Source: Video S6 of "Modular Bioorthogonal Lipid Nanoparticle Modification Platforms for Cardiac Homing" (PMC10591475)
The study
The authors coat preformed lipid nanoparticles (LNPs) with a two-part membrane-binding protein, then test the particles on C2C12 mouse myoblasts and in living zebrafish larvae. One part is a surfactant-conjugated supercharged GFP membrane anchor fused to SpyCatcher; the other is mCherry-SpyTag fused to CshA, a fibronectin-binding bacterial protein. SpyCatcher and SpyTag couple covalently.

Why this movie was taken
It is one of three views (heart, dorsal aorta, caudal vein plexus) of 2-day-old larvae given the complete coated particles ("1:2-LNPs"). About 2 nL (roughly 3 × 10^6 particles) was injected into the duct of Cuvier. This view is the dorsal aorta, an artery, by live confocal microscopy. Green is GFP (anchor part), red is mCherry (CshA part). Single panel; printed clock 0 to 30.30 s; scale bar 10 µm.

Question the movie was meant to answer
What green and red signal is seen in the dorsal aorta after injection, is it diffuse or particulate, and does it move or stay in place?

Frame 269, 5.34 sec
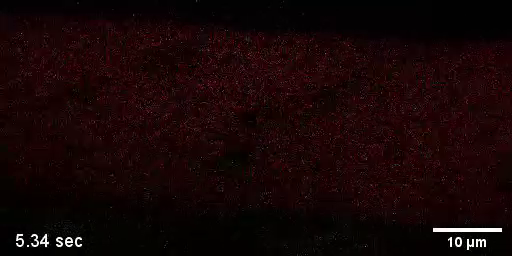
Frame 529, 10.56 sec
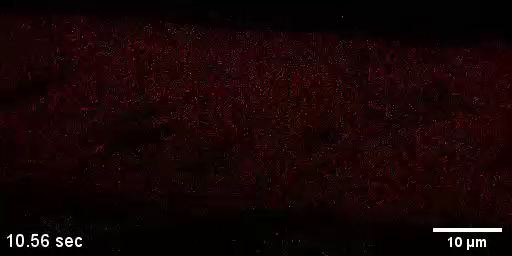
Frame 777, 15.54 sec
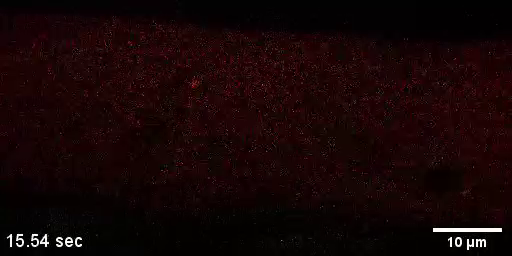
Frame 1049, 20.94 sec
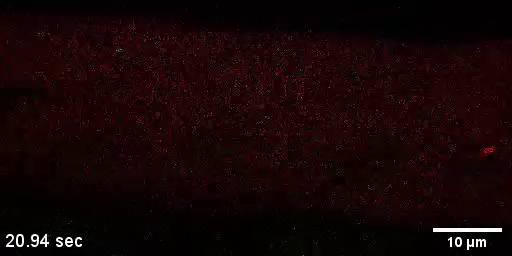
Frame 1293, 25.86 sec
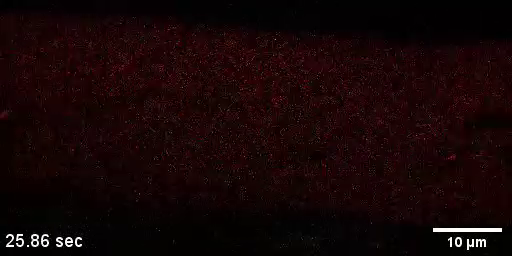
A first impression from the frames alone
The two coat parts often travel on different bodies: mCherry-rich and GFP-rich classes. Seen: most discrete bodies are mCherry-rich with about the same low GFP share as the plasma, while about thirty are clearly GFP-rich with little mCherry. At 23.28 s both kinds share one exposure, so uneven detection or gain alone cannot explain the difference. Background: a fully coupled coat should put GFP anchor and mCherry-CshA on the same LNP. Inference: some anchor and some CshA part may never have coupled, may have separated in blood, or may have aggregated alone. Energy transfer could hide GFP on mCherry-rich bodies but would not remove mCherry from GFP-rich ones. Autofluorescent blood-borne material could account for some GFP-rich bodies. If real, the red signal alone is not a safe report of where the LNPs go.

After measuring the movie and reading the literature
Red and green coat labels rarely seen together
In one fish larva given two-colour coated fat particles, 474 of 476 coloured sightings in the blood of the main artery were clearly only red or only green and 2 were both, but why the colours are apart was not tested.

The decisive tests could not be run: the protein-2 aorta movie was not opened, and no uninjected larva, lipid dye or raw channel exists here. The cause below is therefore inference.

The coated particles were meant to carry a green anchor and a red fibronectin-binding part together. In this larva's dorsal aorta, 474 of 476 classed sightings are one-coloured (460 red, 14 green) and 2 show both; 108 more were too weak to class. Hue falls in two clusters, with one sighting in between. The frames named by the first reader are correct, and one slow green body stays green over three images.

Several measurements cut the other way. The inverted green control fires more often (50) than the green detector (26), so dim greens are unsafe. Two of 26 greens have a red object close by, against 0.2 expected. Three of the 25 brightest red bodies show some green. In the caudal vein of the same treatment, green-bearing bodies are nearly half two-coloured (19 green, 18 both). The red class is best called mCherry-rich.

Sequential scanning is unlikely: red outnumber green thirtyfold, and no displaced partners appear (0 against about 2.1 expected, weak), while the same test finds co-located colours in the 1:3 and caudal vein movies.

Across aorta movies, one fish each, red-only sightings number 460 with CshA-bearing particles, 73 with 1:3 particles and 49 with protein 3, at similar plasma red; green-only sightings number 14, 768 and 0, and 1773 with anchor alone. This association with CshA is seen; that CshA causes it is untested.

The likeliest account of the greens is unreacted anchor on lipid particles (0.6). For the reds, uncoupled CshA-mCherry clusters (0.4) and coupled particles with hidden green (0.4) are about equally likely. For hidden green: Figure 6d shows no red bodies with protein 2 alone and Figure S22e shows 1:2 particles orange-red in cells. For clusters: wall deposits in the caudal vein movie show strong green in the same exposure.

The paper says no LNPs were detected in the aorta, though Figure 6a shows two red bodies there. It proposes unreacted anchor for 1:3 and reports 80% coupling for 1:2. The nearest outside paper opened, PMC11936020, already warns that one label need not show the particle. What is left as new is the colour count in 1:2 blood: a real observation, a new case of a known problem, cause open.

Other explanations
1. Red bodies are coupled 1:2-LNP clusters with GFP hidden by gain, energy transfer or excess red: 0.4. For: S7's bright red bodies carry some GFP; 1:2-LNPs look orange-red in cells (Fig S22e; acid endosomes may dim GFP); protein 2 alone shows no red bodies in stills. Against: strong GFP on S7 wall deposits; does not explain the greens lacking red.
2. Sequential scanning splits one body: below 0.05. Against: red outnumber green about 30 to 1 instead of equal; no displaced partners (0 vs about 2.1 expected, weak power); the same test finds co-located colours in S9 (79 pairs within 30 px vs about 3) and S7 (40 vs 7). Methods do not state the channel order.
3. Noise or compression: below 0.05 for the strong bodies; real possibility for weak greens (inverted control 50 vs 26).
4. Green bodies are autofluorescent material: 0.2. S18 has none, but its green scaling may be lower.
5. Coupled parts separated in blood: 0.05. The bond is covalent; proteolysis untested.
6. Red bodies are blood cells that took up red protein: 0.1. Few with protein 3 argues against non-specific uptake; CshA-driven uptake is not excluded.

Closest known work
PMC10591475 (source, opened): unreacted anchor proposed for 1:3, yields of 80/60%, green granules in 1:3 and 1-LNP blood, red bodies visible in Fig 6a. Left as new: the per-body colour count in 1:2 blood and the excess of red-only bodies there.
PMC11936020 (opened, passages; nearest outside paper): dual-labelled liposomes whose labels separate in serum and cells, so one label need not show the particle. Differs: lipid dyes and cultured cells, not a protein coat in flowing blood.
Abstract only, not opened: PMC10059031 (label loss from dual-labelled polymer particles in vivo), PMC6682401 and PMC7371701 (lipid particles in zebrafish blood), PMC2885655 (CshA and fibronectin).

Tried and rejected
First detection run gave no output. Raw R and G fractions smear because compressed luma leaks, replaced by R-B and G-B. No red body could be followed over three images, so constant colour is shown for one green body only. File 015, opened as an expected protein-2 aorta control, is a heart view; its filter fires on 12,576 bright and 17,051 dark spots, uninformative. The inverted red control is 0 in the main movie but large in S18 (1883) and S7 (1244), as dark blood cells trigger it. In S9 the second detector's 107 red objects are 72% green-bearing, so its red-only number is lower (about 30). Searches found no close paper on CshA-fibronectin clusters in zebrafish blood.

